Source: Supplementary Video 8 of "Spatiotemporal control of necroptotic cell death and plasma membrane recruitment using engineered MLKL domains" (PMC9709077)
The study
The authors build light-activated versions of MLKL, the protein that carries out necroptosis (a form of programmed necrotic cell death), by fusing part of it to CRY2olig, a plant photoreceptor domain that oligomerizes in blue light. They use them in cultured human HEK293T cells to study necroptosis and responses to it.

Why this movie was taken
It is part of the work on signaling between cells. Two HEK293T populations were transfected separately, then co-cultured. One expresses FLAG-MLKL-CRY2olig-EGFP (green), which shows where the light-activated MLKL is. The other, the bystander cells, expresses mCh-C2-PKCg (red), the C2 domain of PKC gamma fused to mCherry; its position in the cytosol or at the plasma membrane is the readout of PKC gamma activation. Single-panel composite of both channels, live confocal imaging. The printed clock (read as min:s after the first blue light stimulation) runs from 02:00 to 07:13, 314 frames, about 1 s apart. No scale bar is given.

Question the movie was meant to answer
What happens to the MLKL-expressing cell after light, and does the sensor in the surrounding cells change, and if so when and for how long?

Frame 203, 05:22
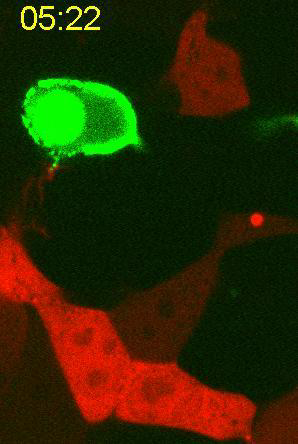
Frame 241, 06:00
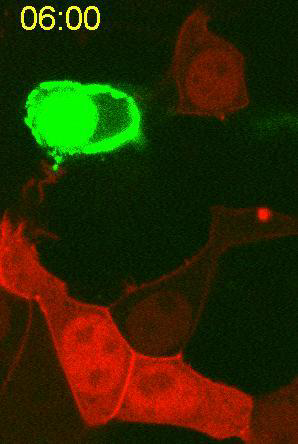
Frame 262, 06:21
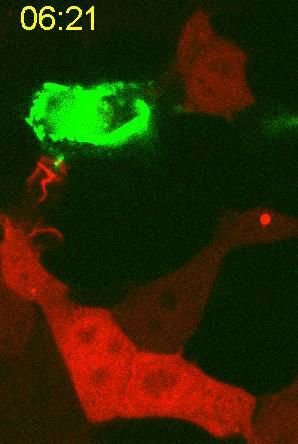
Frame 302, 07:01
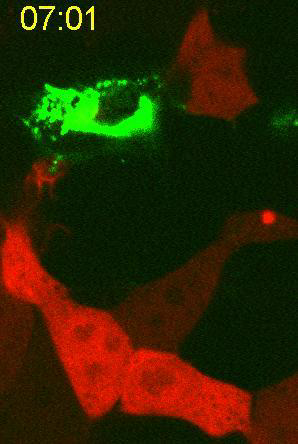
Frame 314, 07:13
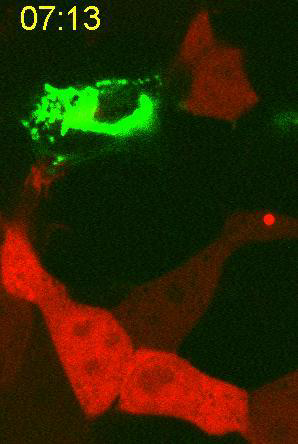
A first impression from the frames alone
The contacting process folds and stays sensor-bright long after the cell-wide calcium pulse ends. Seen: two thin hanging strands become zigzag, bright folds by 06:10-06:21. They stay bright to at least 06:37 while bystander bodies have recovered, then gather into a compact clump. Inference: local calcium may stay high beside leaking contents, or local phosphatidylserine or ruffled membrane may retain C2. Folding could be buckling after tension is lost at the dying cell, or an active ruffle preparing to engulf debris. Thicker folded membrane alone would also look brighter.

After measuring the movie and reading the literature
Neighbor's contacting process lights up late and lingers
After a cell bursts by necroptosis, one neighbor's thin process on the dying cell gathers calcium-sensor signal several seconds later than the rest of that neighbor and loses it last, but this was seen in one process in one movie and shape or focus change has not been ruled out.

What is missing comes first: Video 8 has neither a calcium reporter nor an inert membrane marker, so calcium in the fold and C2 per membrane area are unmeasured. The result rests on one process of one cell at one rupture.

At about 05:58-06:00 the MLKL cell breaches and bystander C2 moves from cytosol to membrane within about 2 s. The process on the dying cell's beaded corner behaves differently. It dims slightly at frames 239-241, climbs to 2.45 times baseline at frame 256, and falls to half at 280. Strand width holds at 5-6.5 px while peak brightness triples; green under those pixels is flat and other cells stay equally sharp. Three protrusion sites elsewhere, one on the same body, came on at 240-241 and were off by 247-256. After frame 290 the structure widens, so the clump is mostly geometry. The strands were already bent before rupture.

Several measurements count against a special contact signal. The left body, apparently the owner, recovers late too (266, against 251-260 for three other cells), so the fold outlasts it by only about 14 s. A ridge with no visible contact is delayed in the same way. The same structure had brightened by up to 2.10 times before rupture, against 2.47 after, although the absolute rise was less than half as large. A one-frame step at 203, probably focus, raised the process by about a third. A second bystander's contact point also brightened late, but did not outlast its body and lies beside strong green.

Video 7, with GCaMP6, offers related evidence in one cell. Cell A, lying along the dying cell, half-recovers at frames 152-161; its neighbor B at 115-116 and two other cells nearby at 103-107. A's contact side keeps 0.37 of its peak at frame 180, its far side 0.05, and dye bleed-through was excluded. A and B were oscillating before rupture, and B and other close cells recovered nearly normally, so proximity is not sufficient.

I put later-falling calcium in this cell's protrusions, filled slowly through a thin neck, at about 40%, and shape or focus change at about 35%. The paper reports the transient pulse and apyrase-resistant attached cells, as amplitudes and cytosolic depletion; Fig. S2 adds a calcium example. Wound-triggered ATP calcium in neighbors and local PKC recruitment are known. What is left as new is the late process signal. A ratio of C2 to a membrane marker with a calcium reporter, in touching and non-touching protrusions, would decide it.

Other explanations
1. Shape or focus: retracting membrane piling up, or process rising into the focal plane (35%). For: same structure brightened 2.1x before rupture; one-frame step at 203; integrated red stays about 2x to the end, 52 -> 99; width doubles after 290. Against: constant width to 280, ridge fades below baseline, other cells equally sharp. It very probably explains the final clump.
2. Whole-cell effect: this cell's pulse is longer and thin membrane-rich sheets show bound C2 best (15%). For: body half-recovery 266; ridge matches. Against: the same body's filopodia were on at 240, off at 256.
3. Lipid retention (phosphatidylserine or PIP2) without extra calcium (5%): not testable here.
4. Bleed-through or compression (<3% for the folds; open for the small upper-right spot).
5. Active engulfment (<5%): gathers into a clump, no visible wrapping.

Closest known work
Nearest: PMC9709077 (source, passages and Fig. 4 opened): same movie, transient C2 recruitment, and attached cells as an apyrase-resistant class. Left as new: the late, longer-lasting signal in one process.
PMC5769656 (opened, passages): wounding one MDCK cell triggers ATP-dependent calcium and cAMP signaling in neighbors, with PKC needed for faster resealing; cAMP-sensor change falls with distance. No protrusion-level signal in passages read.
PMC4946917 (opened, passages): ATP-driven, sometimes spatially confined PKC recruitment in beta cells; no dying cell.
PMC6203740 (opened, passages): burst and sustained release modes of necroptotic cells; neighbor effects left open.
PMC3629559 (abstract opening only): wound calcium flash through gap junctions.
Ten searches gave no report of this in a bystander process; titles and abstracts of open papers only.

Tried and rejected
My first version said three Video 7 regions were prolonged; these segments cut across cells, and sampling by cell leaves one clearly prolonged cell. Duplicated frames: none. Green bleed into folds: rejected. Red dye bleed into Video 7 green: rejected. Global focus drift after rupture: not supported, but local height change not excluded. Brightening by widening: rejected to frame 280, accepted for the clump. 'Unprecedented relative brightening': rejected. Contact as necessary: unproven, the ridge matches. Distance alone as the rule in Video 7: rejected. Tri-nucleate cell ratio unusable; masked upper-tip measure lost its pixels; automatic component map mostly dominated by cell bodies.

